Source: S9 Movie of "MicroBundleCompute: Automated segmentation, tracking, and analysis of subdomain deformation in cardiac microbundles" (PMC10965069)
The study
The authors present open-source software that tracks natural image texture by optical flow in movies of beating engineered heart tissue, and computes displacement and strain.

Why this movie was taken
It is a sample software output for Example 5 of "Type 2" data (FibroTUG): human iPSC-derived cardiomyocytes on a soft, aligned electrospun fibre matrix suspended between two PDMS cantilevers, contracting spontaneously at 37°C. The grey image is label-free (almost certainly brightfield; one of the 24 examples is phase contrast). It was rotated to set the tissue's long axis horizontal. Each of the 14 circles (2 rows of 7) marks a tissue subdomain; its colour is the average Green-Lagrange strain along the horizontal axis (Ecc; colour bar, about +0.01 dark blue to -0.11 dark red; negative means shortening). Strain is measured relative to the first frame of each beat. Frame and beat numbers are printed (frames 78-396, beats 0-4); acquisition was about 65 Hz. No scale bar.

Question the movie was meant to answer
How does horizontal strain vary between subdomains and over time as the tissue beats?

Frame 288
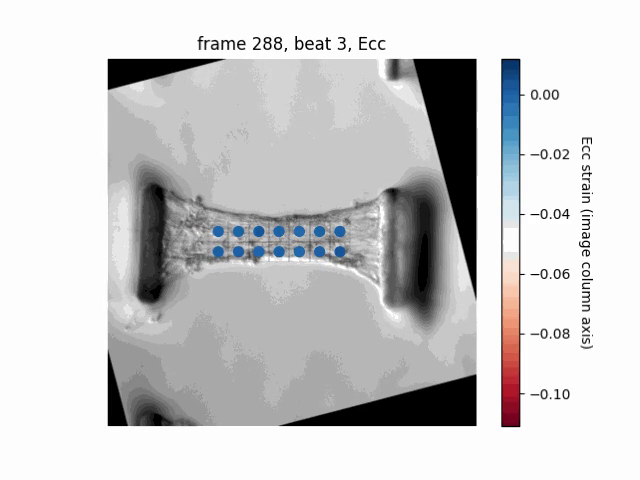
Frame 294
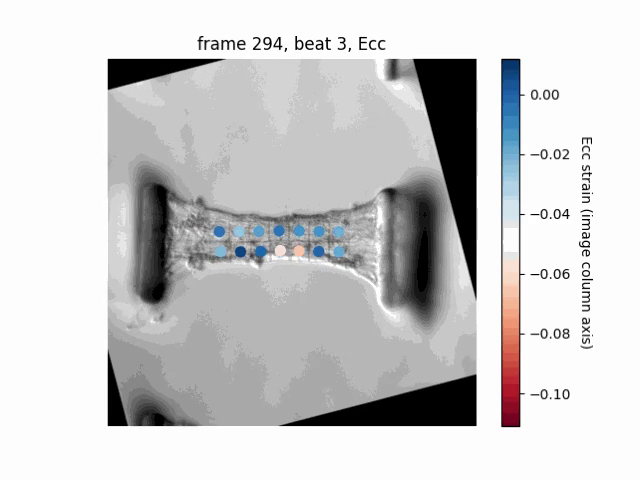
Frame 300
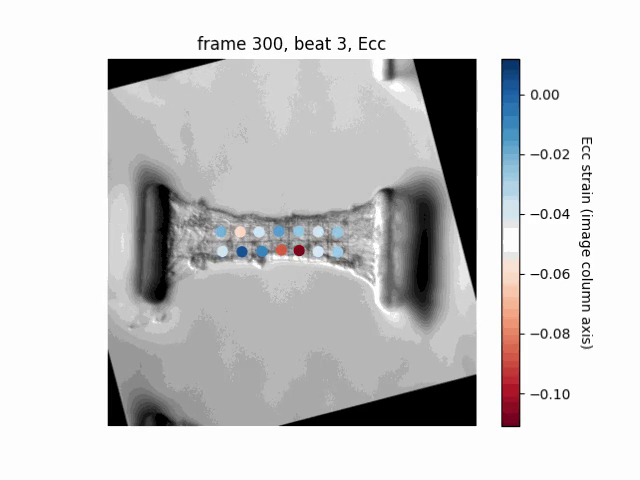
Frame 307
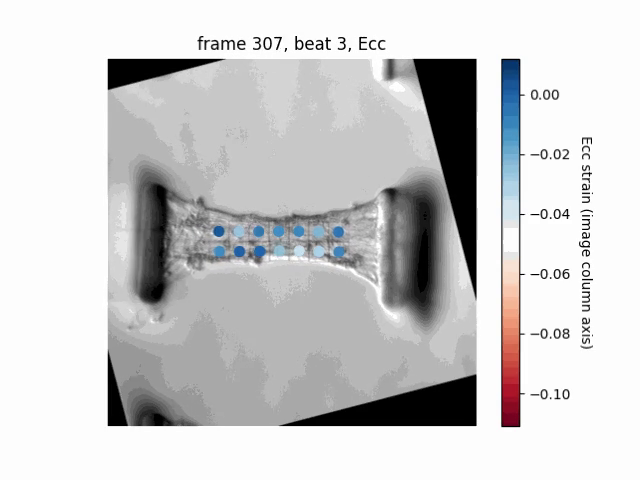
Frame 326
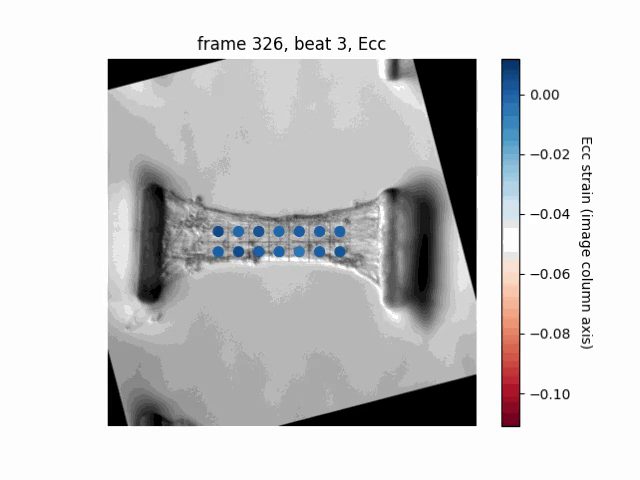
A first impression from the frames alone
A band across the strip contracts late, with earlier-peaking tissue on both sides. Seen: at onset the lower sixth region lengthens to about +0.01 while its left neighbour shortens. It then reaches about -0.05 and holds that while the neighbour is already re-lengthening. The upper sixth region also holds its shortening late, while the right-end column levels off and relaxes earlier. The sequence recurs in all five beats. Inference: with earlier tissue on both sides, a single wave crossing from one end does not explain it easily. Onset, peak and relaxation are shifted by unequal amounts, so a pure delay does not fit either. Candidates are local late activation or poor coupling, mechanical hold-back by strong neighbours, or a delayed force rise after early stretch. Stretch activation is known in heart muscle but was not measured here.

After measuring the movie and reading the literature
Part of a beating heart strip appears late
In one lab-grown strip of human heart muscle, the tracking software shows one small patch stretching slightly and then shortening about 45 milliseconds after the patches beside it in all five beats; the paper already plots this curve for the first beat, my independent checks support it only in part, and its cause was not tested.

First, what could not be shown. Deciding why a patch of beating heart muscle is late needs calcium or voltage imaging, pacing from each end, or re-tracking of the raw movie. None was possible here, and one check I could run went partly against the finding.

The strip is human stem-cell heart muscle between two posts; software colours 14 regions by shortening. In that output one region, the lower sixth (B6), lengthens by 0.007 to 0.011 as its left neighbour B5 begins to shorten, then starts 4.5 frames, peaks 2.6 to 3.0 frames (about 43 ms) and half-relaxes 1.5 to 2.2 frames after B5. It peaks about three frames after B7 on the other side. This holds in 5 of 5 beats of one tissue.

The larger claim of a late band is weaker. The region above, A6, lags A7 by about three frames but A5 by only about one; A4 peaks as late and B3 starts about as late. The flat hold at -0.05 is at least partly lost colour resolution.

Checks that ignore colour disagree in part. Spacing between dots shows no clear early stretch, and the gap from B6 to B7 starts late but relaxes early. Texture below the row shows an early gap, but its baseline drifts. The paper's own synthetic test has strain errors up to 0.0049, not far below the early lengthening.

Two explanations remain close. A patch that builds force late, slowly or weakly beside strong tissue would be pulled long and then shorten late (about 50%). Or rotation, out-of-plane motion and the bright rim distort strain in the lower row (about 40%): dots there move sideways, the authors note out-of-plane motion in these thin tissues, and the two posts of this strip report forces differing about twofold. Such an error would also repeat each beat. Stretch activation is untested.

In a second strip of this type, S7, 1 of 28 regions first lengthens, in 5/5 beats, and two of four regions in the next column are late; the bottom one is not. In a Type 1 strip, 0 of 15 do this.

The paper already plots the B6 curve for beat 0 (Fig 5, Fig S2_2) and says regional peaks do not coincide. Related work by the same toolmakers measures such asynchrony in 670 tissues, and early lengthening with late shortening is known in the heart. What is left is a set of delay values, not a new phenomenon.

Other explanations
Main probabilities sum to about 1.
A. Patch with different force development plus coupling: 50%, comprising simultaneous but weak, slow or compliant patch (about 30%) and local late activation or poor coupling (about 20%). Late activation: onset is late from both sides, but relaxation is delayed less. One wave from an end is awkward, since B1, B4 and B7 start within -0.6 to -0.2 frames of B5 while B3 and B6 are about four frames late; strain timing in coupled tissue is not activation timing, so a wave is not excluded.
B. Measurement geometry (rotation, shear, out-of-plane motion, bright rim): 40%. For: row B lies on the rim; transverse dot motion of -1.1 to -1.7 movie px at B4-B5; the paper says out-of-plane motion is more visible in Type 2; pillar forces in this tissue differ about twofold, near 4 and 1.9 µN; dot spacing disagrees in part. Against: 5/5 beats, smooth published curve. A repeatable geometric error would also recur every beat, so repetition does not exclude it.
C. Delayed force rise after stretch (stretch activation): 5%; untested, and the stretch itself is uncertain.
D. Colour or compression artefact, or other: 5%; the published curve excludes it for the timing but it likely makes the flat hold.

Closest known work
Nearest: PMC10965069 (source, opened): the same B6 curve plotted for beat 0 plus a general asynchrony statement. Left as new: only delay values over five beats and the unevenness of the band.
PMC13492994 (opened, passages): 670 fibroTUG tissues with strain-peak asynchrony and synchrony metrics; the same kind of heterogeneity, but no early-stretch, late-shortening patch singled out in the passages read.
PMC8393947 (opened, passages): review of early systolic lengthening and post-systolic shortening, said to be inducible by imbalance between neighbouring segments including delayed contraction; similar strain signature, in the heart.
PMC11653763 (opened, passages): fibroTUG platform, contractility, calcium and modelling; no regional delay in passages read.
PMC4512705 and PMC13574337 (not opened; abstracts): model of asynchronous activation; sarcomere heterogeneity at a smaller scale.

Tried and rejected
Shifted-window strain from S8: unusable. Texture tracking outside the dots: early gap seen but baseline not returning. Dot-spacing test per beat: did not show the early stretch, and the B6-B7 gap relaxed early, against the reading. Pure-delay fit: 10% residual for B6, 6-7% for the A6 and B7 fits, a modest difference. Literal hold at -0.05: not kept. Uniform two-row band: not kept. Full-width late column in S7: not kept, since D5 relaxes early.

